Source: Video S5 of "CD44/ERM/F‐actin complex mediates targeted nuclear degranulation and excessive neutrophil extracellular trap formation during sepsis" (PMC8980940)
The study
The authors work with neutrophils from human blood, and with a mouse sepsis model, to ask how granule enzymes such as myeloperoxidase could reach the nucleus when neutrophils form extracellular traps (released DNA carrying granule proteins), and whether the actin cytoskeleton plays a part.

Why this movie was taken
It follows F-actin alone in living neutrophils stimulated with PMA, a chemical activator used to induce trap formation (100 nM elsewhere in the paper). Red is the F-actin label; the live dye is not named. Grey appears to be a transmitted-light image of the same field. There is one panel and no nuclear or membrane label is listed. Live cells were kept at 37°C and 5% CO2 on a confocal microscope. The legend gives one picture every 20 s for 30 min, but the file has about 149 distinct frames, more than that implies, so the time per frame is uncertain. No clock or scale bar is visible in the two frames seen, and whether the first frame is the moment of PMA addition is not stated.

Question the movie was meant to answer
Does the F-actin signal in a neutrophil change after PMA, and if so when and where?

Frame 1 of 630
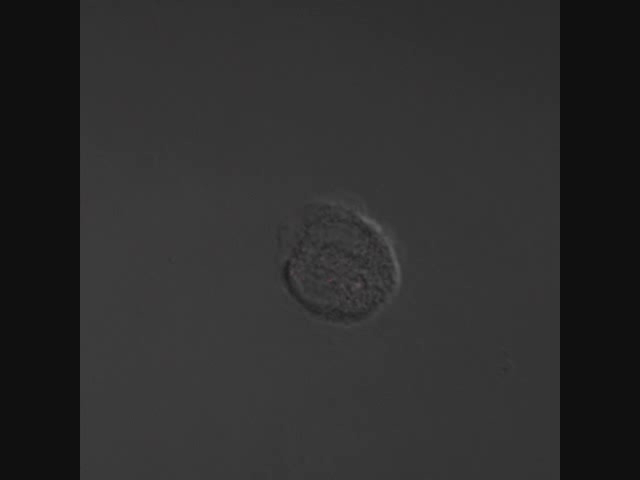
This lone human neutrophil is intact and only weakly labelled for F-actin, a low baseline for judging what PMA does. A neutrophil packs its cytoplasm with granules holding myeloperoxidase and elastase around a lobed nucleus, and an actin cortex under the membrane normally gives it shape, drives crawling and helps control granule access to the surface. PMA bypasses receptors and activates protein kinase C, which switches on the NADPH oxidase. In other work, the resulting oxidants help free granule enzymes to reach the nucleus and loosen chromatin before the trap is released, and actin is typically taken apart along the way. The experiment asks whether, when and where F-actin changes in this sequence.

Here the cytoplasm is densely granular, and two smoother areas that exclude granules are probably nuclear lobes, though no DNA label confirms this. The outline is nearly round, with a thin, faint veil along part of the edge, probably a lamella or ruffle, suggesting the cell is attached and its membrane active. The F-actin label shows only a few faint specks among the granules and no continuous cortical ring. That could mean little polymerised actin, but slow uptake of the live dye or weak detection would look the same, and time since PMA is unknown.

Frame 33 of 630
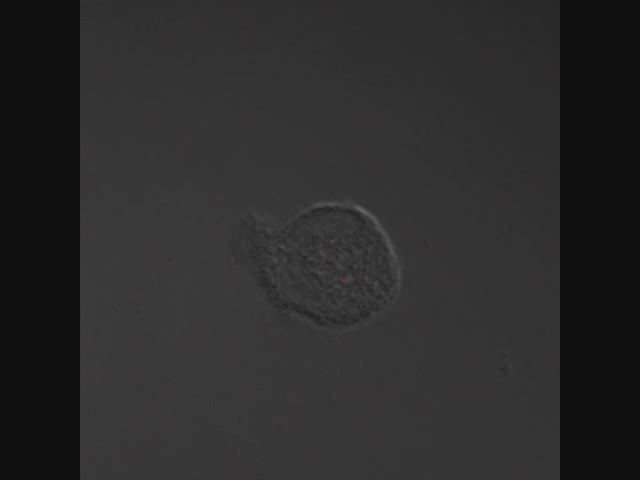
The neutrophil is polarising: it gives up its scattered ruffles and pushes one pseudopod out of a single side. A ragged fringe appears there first, then lengthens steadily into a broad protrusion with a thin, granule-poor tip. Granular cytoplasm fills its base, while the thin veil at the cell's upper margin fades to a smooth edge. The cell body barely moves, so this is protrusion without crawling so far.

Such a flat, irregular front is usually built by Arp2/3-branched actin pushing the membrane. PMA could drive it through protein kinase C, though spontaneous motility would look similar; a pressure-driven bleb is less likely given the uneven edge. Yet the F-actin label does not mark the pseudopod or cortex, only one or two weak specks deep in the cell body, one of them recurring. That weakens the earlier "little polymerised actin" reading: the dye is probably under-reporting filaments. The cell remains intact, with no sign of trap release.

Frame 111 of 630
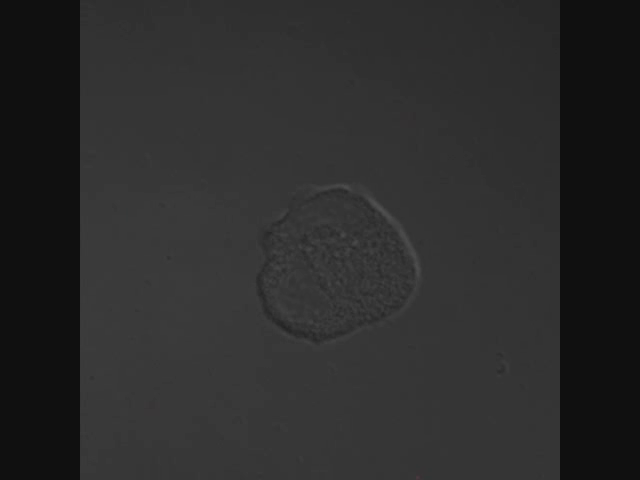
The neutrophil is spreading on the substrate rather than polarising. The single pseudopod is withdrawn early, and short ruffles and lobes then come and go around the margin: a ragged fringe on several sides, a knob and then a pointed peak at the upper edge, and a brief lobe at the lower left. No front persists, so the earlier reading of polarisation described only a passing protrusion. Meanwhile the cell's footprint grows clearly and becomes broader and more angular.

PMA is known to make neutrophils adhere and spread through protein kinase C and β2 integrins, which probably explains this. Softer edge contrast fits flattening, though some swelling is possible. Two granule-poor areas now stand out, with granules packed between and beside them; flattening could expose nuclear lobes this way, so this alone does not show chromatin decondensation.

The few F-actin specks fade to nothing detectable. Continued protrusion argues against wholesale actin loss, so bleaching, loss of focus or poor labelling remains likely. The cell outline stays intact.

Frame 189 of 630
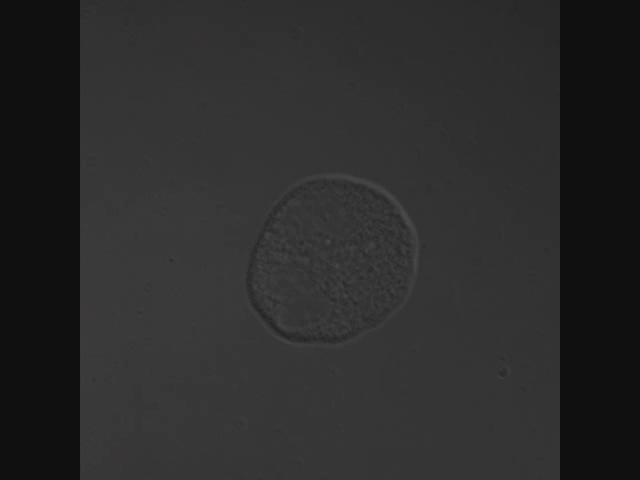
The neutrophil stops ruffling and settles into a smooth, nearly round, spread shape. At first its upper margins still form ragged lobes and notches. The side facing the lower granule-poor area smooths out first, small scallops linger on the opposite upper edge, and then these too disappear, leaving an even border. The footprint grows slightly rather than shrinking, so this is not the cell pulling in or detaching. PMA activates protein kinase C without any directional cue, so uniform spreading is plausible. Loss of the branched actin that drives ruffles, or mild swelling that pulls the membrane taut, would look similar.

One F-actin speck appears between the upper granule-poor area and the scalloped margin, stays near there for a while, and is gone once the edge is smooth. It could be a small actin focus, but a dye-laden granule or aggregate is equally possible; no cortical ring appears. Both granule-poor areas persist, granules stay packed around them, and nothing is released.

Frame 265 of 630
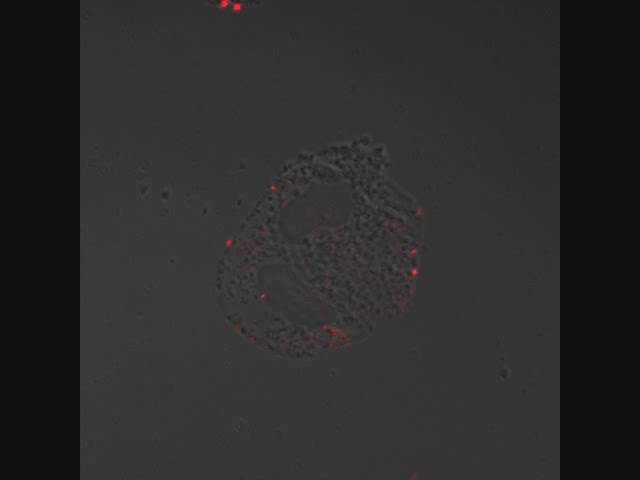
The neutrophil's quiet, spread state ends abruptly, first with a local burst through its cortex and then, probably, with failure of the plasma membrane. For most of the interval its smooth border holds, its footprint grows by about an eighth, and no F-actin label is detectable; wavy ridges appear inside both granule-poor areas, perhaps folds of the nuclear surface or changing chromatin. Then a plug of granule-packed cytoplasm pushes out through the upper margin while a small, clear bleb balloons from the opposite edge, with most of the rim still intact and almost no label. Internal pressure breaking through a weak cortex would do this. Immediately afterwards the bright rim gives way all round to a thin, uneven outline, the bleb is gone, and the two granule-poor areas become smooth, sharply bounded ovals, as loss of cytosol would allow.

F-actin label appears only at this second step, as puncta along the margin, a cluster at the lower edge and a faint haze over the lobes, so it follows the first breach. It forms no cortical ring and may be cortical remnants or patches, or dye entering a leaky cell. Label at the field's edge, probably part of another cell, appears just before, so a shared focus or recording change is not fully excluded, and new actin assembly is not established. No extruded chromatin is identifiable without a DNA label.

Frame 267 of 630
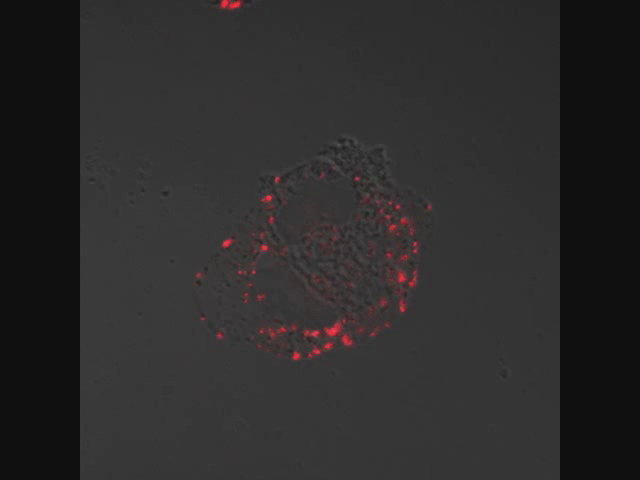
The neutrophil is now collapsing fast, which strengthens the reading that its plasma membrane has failed. Within about one recorded step, its lower left margin bulges outward into a thin, granule-poor apron, while granules remain densely packed between the two probable nuclear lobes and heaped at the upper edge. Cytoplasm escaping or flowing through a weakened cortex would produce this. More dark specks lie in the medium beside the cell, possibly shed granules. A sharp ridge now borders the lower lobe, but chromatin release cannot be judged without a DNA label.

F-actin label rises sharply as discrete puncta, densest along the right and lower margins and around the lower lobe, with only a few on the apron's edge. The labelled spots away from the cell do not brighten similarly, so a simple detection change is less likely. The puncta could be fragments of a broken cortex, made visible as dye enters the leaky cell; new polymerisation or dye binding to other exposed material remains possible.

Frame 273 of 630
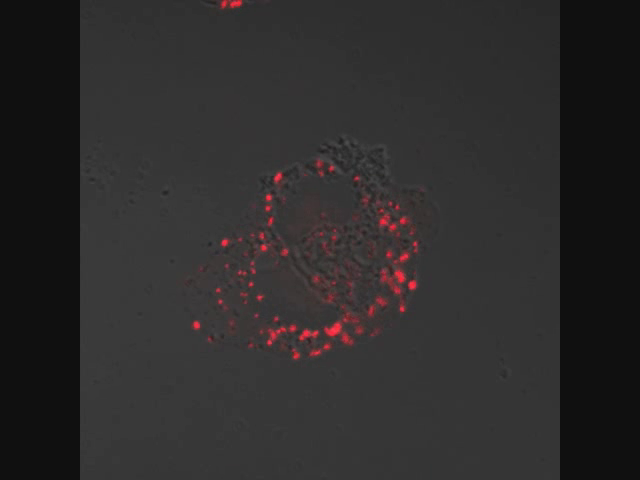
The ruptured neutrophil keeps spilling its peripheral cytoplasm outward while its interior holds together. The apron at lower left spreads further and loses its rounded border, becoming a thin area of scattered specks and puncta. A smaller, faint veil also pushes out at the upper right. Such outflow without ruffles fits passive spreading through a failed membrane and cortex better than actin-driven protrusion. Both probable nuclear lobes keep nearly the same size and place, so chromatin swelling or release is not evident. The granule mass between them looks looser, perhaps because cytosol is draining away.

F-actin puncta brighten and multiply, mostly at sites already labelled. They now bead the upper lobe's left border and more of the lower lobe's edge, and faint label spreads among the granules. Along the right and lower margins the puncta largely stay put, suggesting anchored material, while those on the apron shift outward. Continuing dye entry onto cortical or perinuclear actin remnants could explain this; local polymerisation or non-specific binding remains possible.

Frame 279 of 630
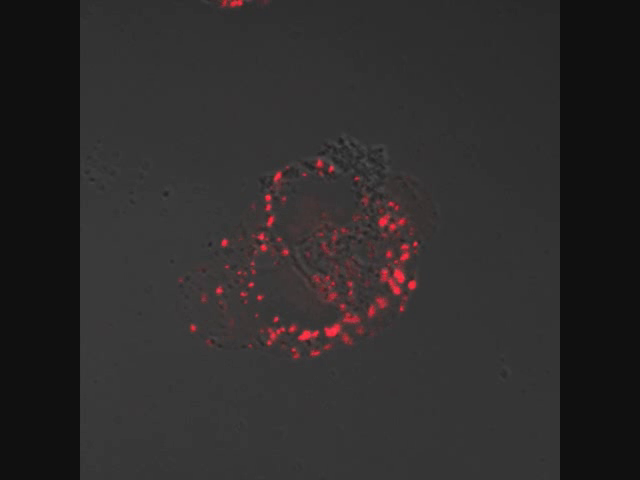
The ruptured neutrophil's label gain is moving inward, while its weakened edge keeps giving way. Within the granule mass between the two probable nuclear lobes, faint F-actin label rises by nearly half and sharpens into more distinct puncta, most clearly beside the ridge bordering the lower lobe. The right margin and the upper lobe's left border still brighten too, though less steeply at the right margin, while the lower-margin clusters have levelled off. This outside-to-inside order fits dye reaching actin remnants deeper in a permeable cell, although local polymerisation or dye sticking to exposed granule material would look similar.

At the upper right, the small veil swells into a smooth, rounded, faintly labelled blister. Its shape suggests that membrane there still holds fluid and has lifted off its cortex, so the earlier picture of open spillage probably does not apply everywhere. The opposite apron creeps outward, carrying a few puncta with it.

The upper lobe keeps its size and outline, and the lower shows no clear growth, with only a weak haze over both, so neither nuclear actin nor chromatin release can be claimed.

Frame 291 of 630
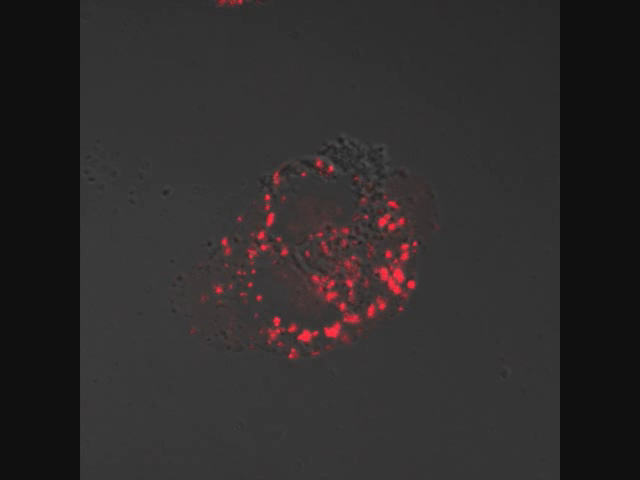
The ruptured neutrophil keeps gaining F-actin label, now mostly in its interior, while a few of the outermost puncta fade. Total label still rises by about a quarter, so this is continued gain with local loss rather than transfer from edge to centre. Puncta beside the lower lobe's ridge and within the granule mass brighten and merge into larger patches, at sites that were already faintly labelled. The clusters on the right and lower margins hold their places and still brighten modestly, which suggests material anchored to cortex or substrate. On the apron, puncta near the outer edge fade as its faint border creeps outward, probably because loose fragments disperse, disassemble or drift out of focus. Growing dye access to deeper actin remnants fits this best; clumping of fragments or dye binding to granule contents would look similar.

The ridge looks shorter and softer, perhaps as the lobe's border relaxes. Haze strengthens clearly over the lower lobe next to the bright patches and only slightly over the upper lobe. It could lie above or below them, so actin inside the nucleus is not shown. The blister has nearly stopped growing and carries a faint, even label. Neither lobe clearly expands.

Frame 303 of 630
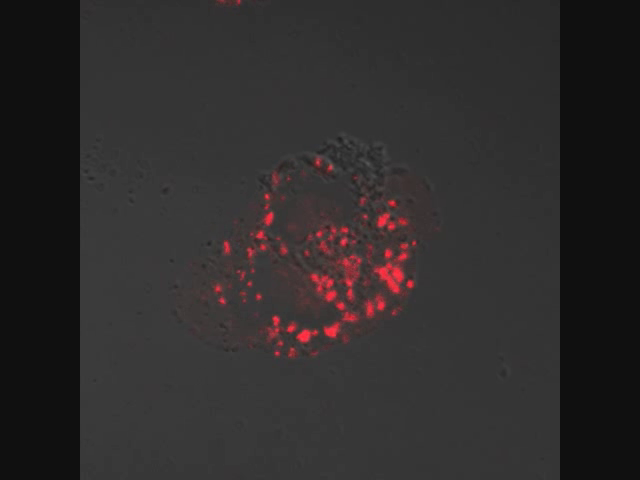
The ruptured neutrophil has slowed into a phase of small, local changes, as if the burst of outflow and labelling is running down; total F-actin label rises by less than a tenth. Label still consolidates in the interior, where a grainy patch deep in the granule mass becomes denser, and along the right margin, where neighbouring puncta join into one larger patch with little overall gain. Meanwhile a few small puncta at the upper lobe's left shoulder and on the apron dim or vanish. Because gain and loss occur together, dye entry alone explains this less well; remnants are probably also clumping in some places and dispersing or breaking down in others, though small focus shifts could contribute.

The bright clusters along the lower margin stay put, so that material still seems anchored. The apron and blister barely advance, suggesting that little pressure remains to drive outflow. Both probable nuclear lobes keep their outlines. Haze over the lower lobe does strengthen, most next to the bright interior patches, while the upper lobe's hardly changes; glow from overlying or neighbouring label would give this pattern, so actin entering the nucleus is not shown, and there is still no sign of chromatin expanding.

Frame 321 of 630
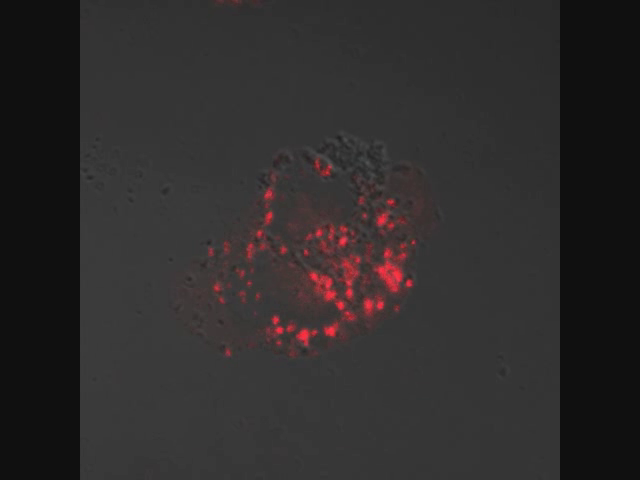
The ruptured neutrophil is loosening slowly, and its F-actin label is spreading from compact puncta into a more diffuse signal. The large right-margin patch turns grainier, and the small outermost puncta below it and on the apron dim, while haze strengthens over the lower lobe beside the bright interior patches and inside the blister. Remnants that fragment or depolymerise, or release dye, would do this; a slight focal shift would also soften puncta. The haze borders the lobe's brightest neighbours, so it could be out-of-focus or overlying signal and does not show actin in the nucleus.

Change is not all loss: puncta at the upper lobe's top edge gather into one grainy cluster, a bead on its left border brightens late, and a new punctum appears at the apron's lower rim and stays, probably a drifting fragment that lodged there. The arched border above the upper lobe now looks interrupted, with a rounded knob on its left, perhaps membrane curling back. Both lobes otherwise hold their shape, so chromatin release is still not evident.

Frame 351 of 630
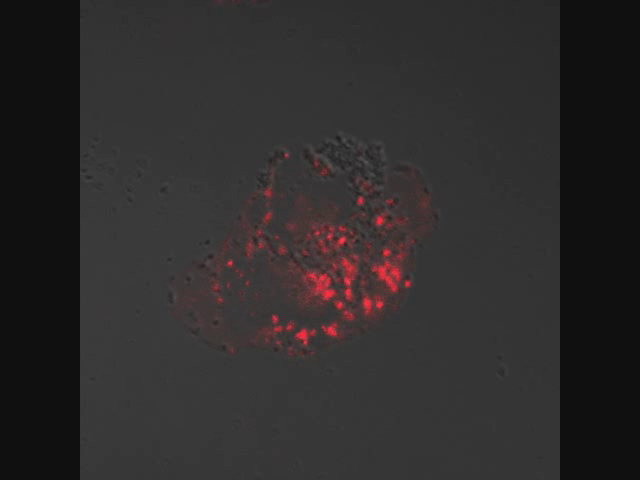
The ruptured neutrophil's remaining wall is opening around the upper lobe. The arched border above that lobe parts further, leaving a clear gap between a curled knob and the granule heap, as two recoiling ends of torn membrane would. At its left shoulder, a faintly labelled edge pulls away from the bead column, opening a small label-free pocket. The upper granule-poor space is therefore no longer closed, which could give nuclear material a way out, but none is identifiable without a DNA label.

Most compact F-actin label declines. Puncta on the apron, the beads on the upper lobe's left border and the cluster at its top edge fade most, while the lower-margin clusters stay put and lose only about a sixth. Actin remnants are probably breaking up or releasing dye unevenly. Bleaching alone does not fit, because a punctum at the base of the granule heap brightens markedly meanwhile.

The patch beside the ridge blurs and broadens, and its haze reaches further over the lower lobe. This could be label entering a nucleus with a leaky envelope, but signal spreading above or below it would look the same. Faint label now fills the apron and blister. The granule heap itself stays almost unlabelled, which weakens the idea that the dye simply sticks to granules.

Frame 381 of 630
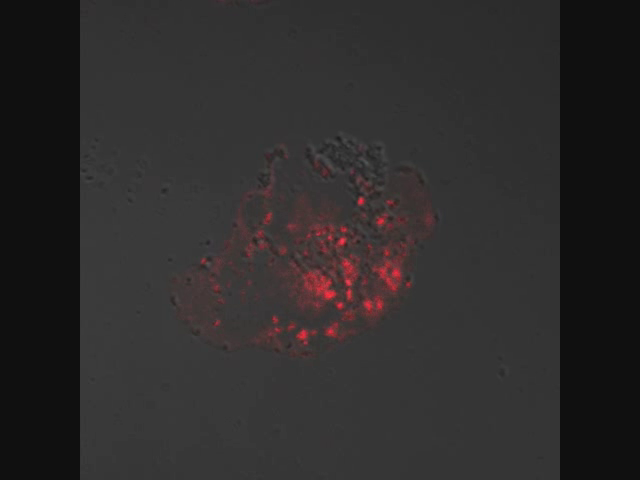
The ruptured neutrophil's F-actin label continues to shift from compact puncta to diffuse signal, and the loss now reaches its most stable sites. The interior patch beside the lower lobe turns from merged bright spots into a grainy, rounded cloud. The right- and lower-margin clusters keep their positions but lose about a fifth to a quarter of their label, so being anchored slows their loss without preventing it. Filament breakdown or dye release probably contributes. Bleaching may add to it, but cannot explain why the punctum at the base of the granule heap still brightens slightly, and the heap stays equally sharp, so focus drift is unlikely to be the main cause.

The apron's small puncta mostly vanish, leaving an even, faint haze. One spot brightens at its lower rim and then fades, and another lodges at its upper edge, as drifting fragments would. The pocket at the upper lobe's left shoulder gains a clear, rounded, labelled outline and widens a little, probably a second small blister, supporting the idea that parts of the membrane still enclose fluid. The gap in the arched wall above the upper lobe remains open and widens slightly.

Haze over the lower lobe broadens slightly, but its depth is unresolved. Chromatin release remains undemonstrated.

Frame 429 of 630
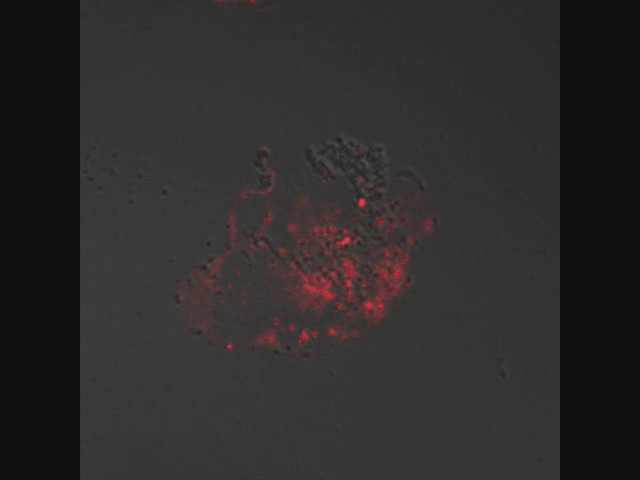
The ruptured neutrophil's remaining F-actin is losing its compact organisation, gradually and now along its anchored margin too. The right-margin clusters blur into one grainy band, the interior patch frays into a cloud with ragged edges, and the lower-margin clusters shrink and dim in place. Yet one punctum at the base of the granule heap stays sharp and bright, and an elongated spot in the granule mass also persists. Uniform bleaching or a simple focus shift would hardly spare these, so uneven filament breakdown or dye release is more likely; the survivors could be dense actin clumps or dye aggregates.

The torn wall above the upper lobe recoils further: its knob draws back and curls, and the gap widens by more than half, so the granule-poor space there lies broadly open to the medium. Beside it, the small blister at the left shoulder widens and its labelled border grows clearer, while a bead inside it fades, so that membrane probably still encloses fluid. The apron has stopped advancing and even draws in slightly, perhaps from elastic recoil. A bright punctum appears at its lower rim only at the end, too late to judge.

Haze remains over both probable lobes, and its source and depth are unresolved. Any chromatin leaving through the gap would be invisible here, so release is neither shown nor excluded.

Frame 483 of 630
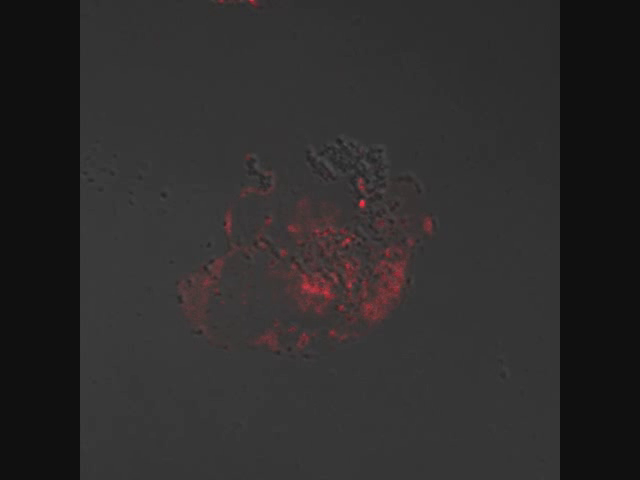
The ruptured neutrophil continues its slow loss of compact F-actin, but its membrane sheets and pockets still change shape. The lower-margin clusters shrink and dim, one reduced to a faint open loop, and the right-margin spots merge into an even, grainy band. The elongated spot in the granule mass, a survivor in the last note, now weakens too. The punctum on the apron's rim disappears early in the interval, so it was probably a passing fragment.

Label does not fall everywhere. The punctum at the base of the granule heap stays bright while a spot just above it strengthens, and patches intensify on the outer walls of both blisters, even as the haze inside the right one thins. On the apron, the haze begins to draw away from the cell body and concentrate toward the outer edge. That argues against bleaching alone; fragments gathering on membrane, or a membrane fold turning edge-on, could explain it. The left blister bulges slightly further outward. The granule-bearing knob above it draws back again, widening the gap in the upper wall by about a third, so recoil of torn membrane is probably still under way.

The interior cloud dims at its fringe but keeps a bright core. Haze over the probable lobes does not clearly increase, and chromatin release remains unproven.

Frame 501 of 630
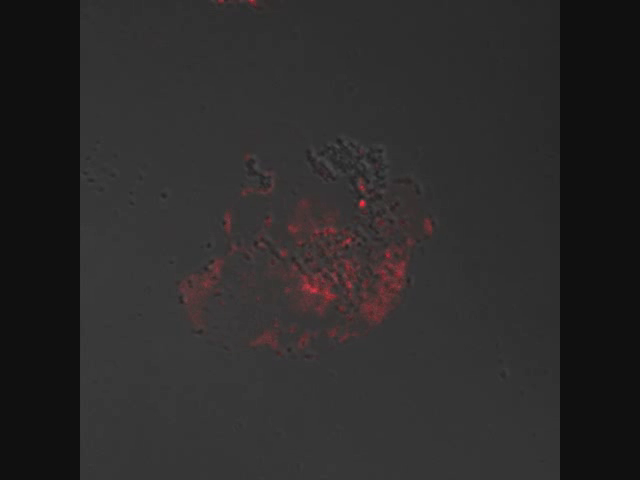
The ruptured neutrophil changes little over this interval: its remnants have nearly settled, and compact F-actin keeps declining slowly. Along the lower margin the clusters dim further, and the open loop noted earlier loses its clear shape. The interior patch thins to a narrow bright streak beside the lower lobe, while the right-margin band stays in place but becomes patchier. Slow filament breakdown or dye loss could explain this, and bleaching may add to it.

The punctum at the base of the granule heap remains bright, but the spot above it and the patch on the right blister weaken slightly, so their earlier gain was not sustained accumulation. The left blister's labelled border looks less continuous near its granule chain, perhaps because that membrane is thinning or tilting out of focus; the blister has not visibly collapsed.

Granules and both probable lobes hold their positions, and haze over the lobes shows no clear increase, so neither nuclear actin entry nor chromatin release is supported.

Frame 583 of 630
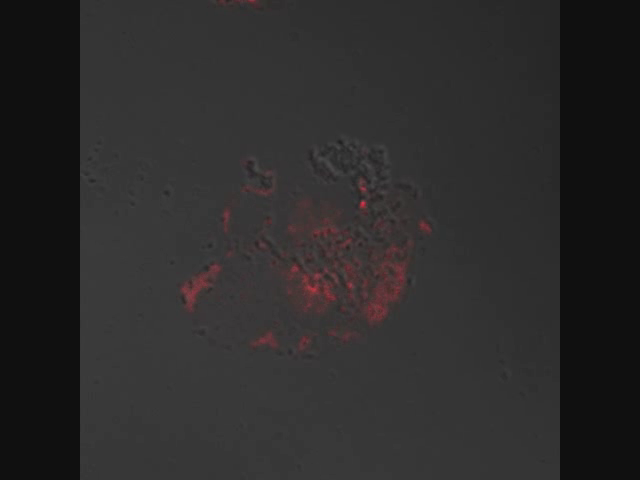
The ruptured neutrophil's remnants are still rearranging slowly, and some of its outlying F-actin label is condensing rather than simply dispersing. On the apron, a diffuse, grainy patch draws into a narrower, denser strip: its inner edge retreats outward while its outer edge stays nearly fixed, and its peak brightens although total apron label falls by about a seventh. Existing label is therefore being packed together. Recoil or folding of a loosened membrane sheet would do this, and so could expansion of the clear material beside it, which might include chromatin; new polymerisation is not needed to explain it.

Elsewhere compact signal keeps weakening. The right-margin band becomes mesh-like, retaining most label at its lower end, and even the long-lived punctum at the base of the granule heap dims and shrinks. Bleaching may contribute. A small, abrupt loss of sharpness early in the interval also softens fine detail, so graininess is a weak guide here.

The interior streak broadens into a grainy cloud with short branches, so its earlier thinning was not lasting. Haze over the upper lobe becomes more even, yet its depth is unresolved. The label-free space beside the strip widens, but its contents are unknown, and without a DNA label chromatin release remains undemonstrated.

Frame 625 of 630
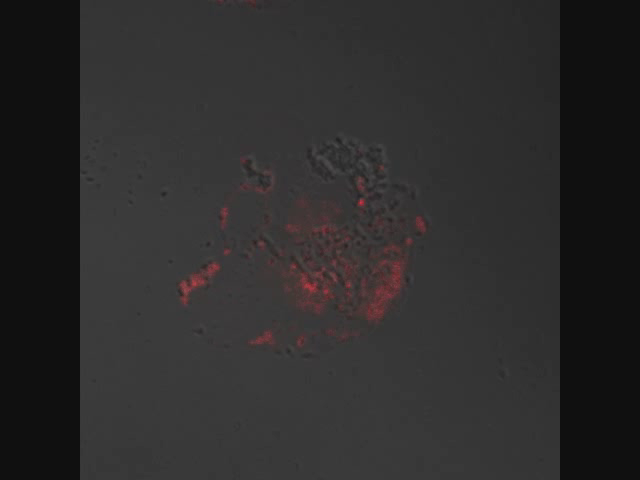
The ruptured neutrophil has reached a near-steady end state: its remnants hold their places and its total F-actin label no longer falls. The right-margin band keeps its overall label but turns from an open mesh into a more even, grainy strip and loses its brighter lower end, while the interior cloud and the long-lived punctum at the base of the granule heap weaken only a little. The apron's strip keeps narrowing from its inner side and ends brighter and more beaded, consistent with a folded or recoiling membrane edge that packs actin remnants together, or with clear material pressing against it.

Both blisters persist without clear expansion, and the haze over the probable lobes does not build. In this cell, then, the F-actin signal changes mainly at rupture, first at the margin and then inside, and more than half of the peak signal is later lost. Because dye entry could produce that rise, it does not establish new polymerisation, nuclear actin or trap release.

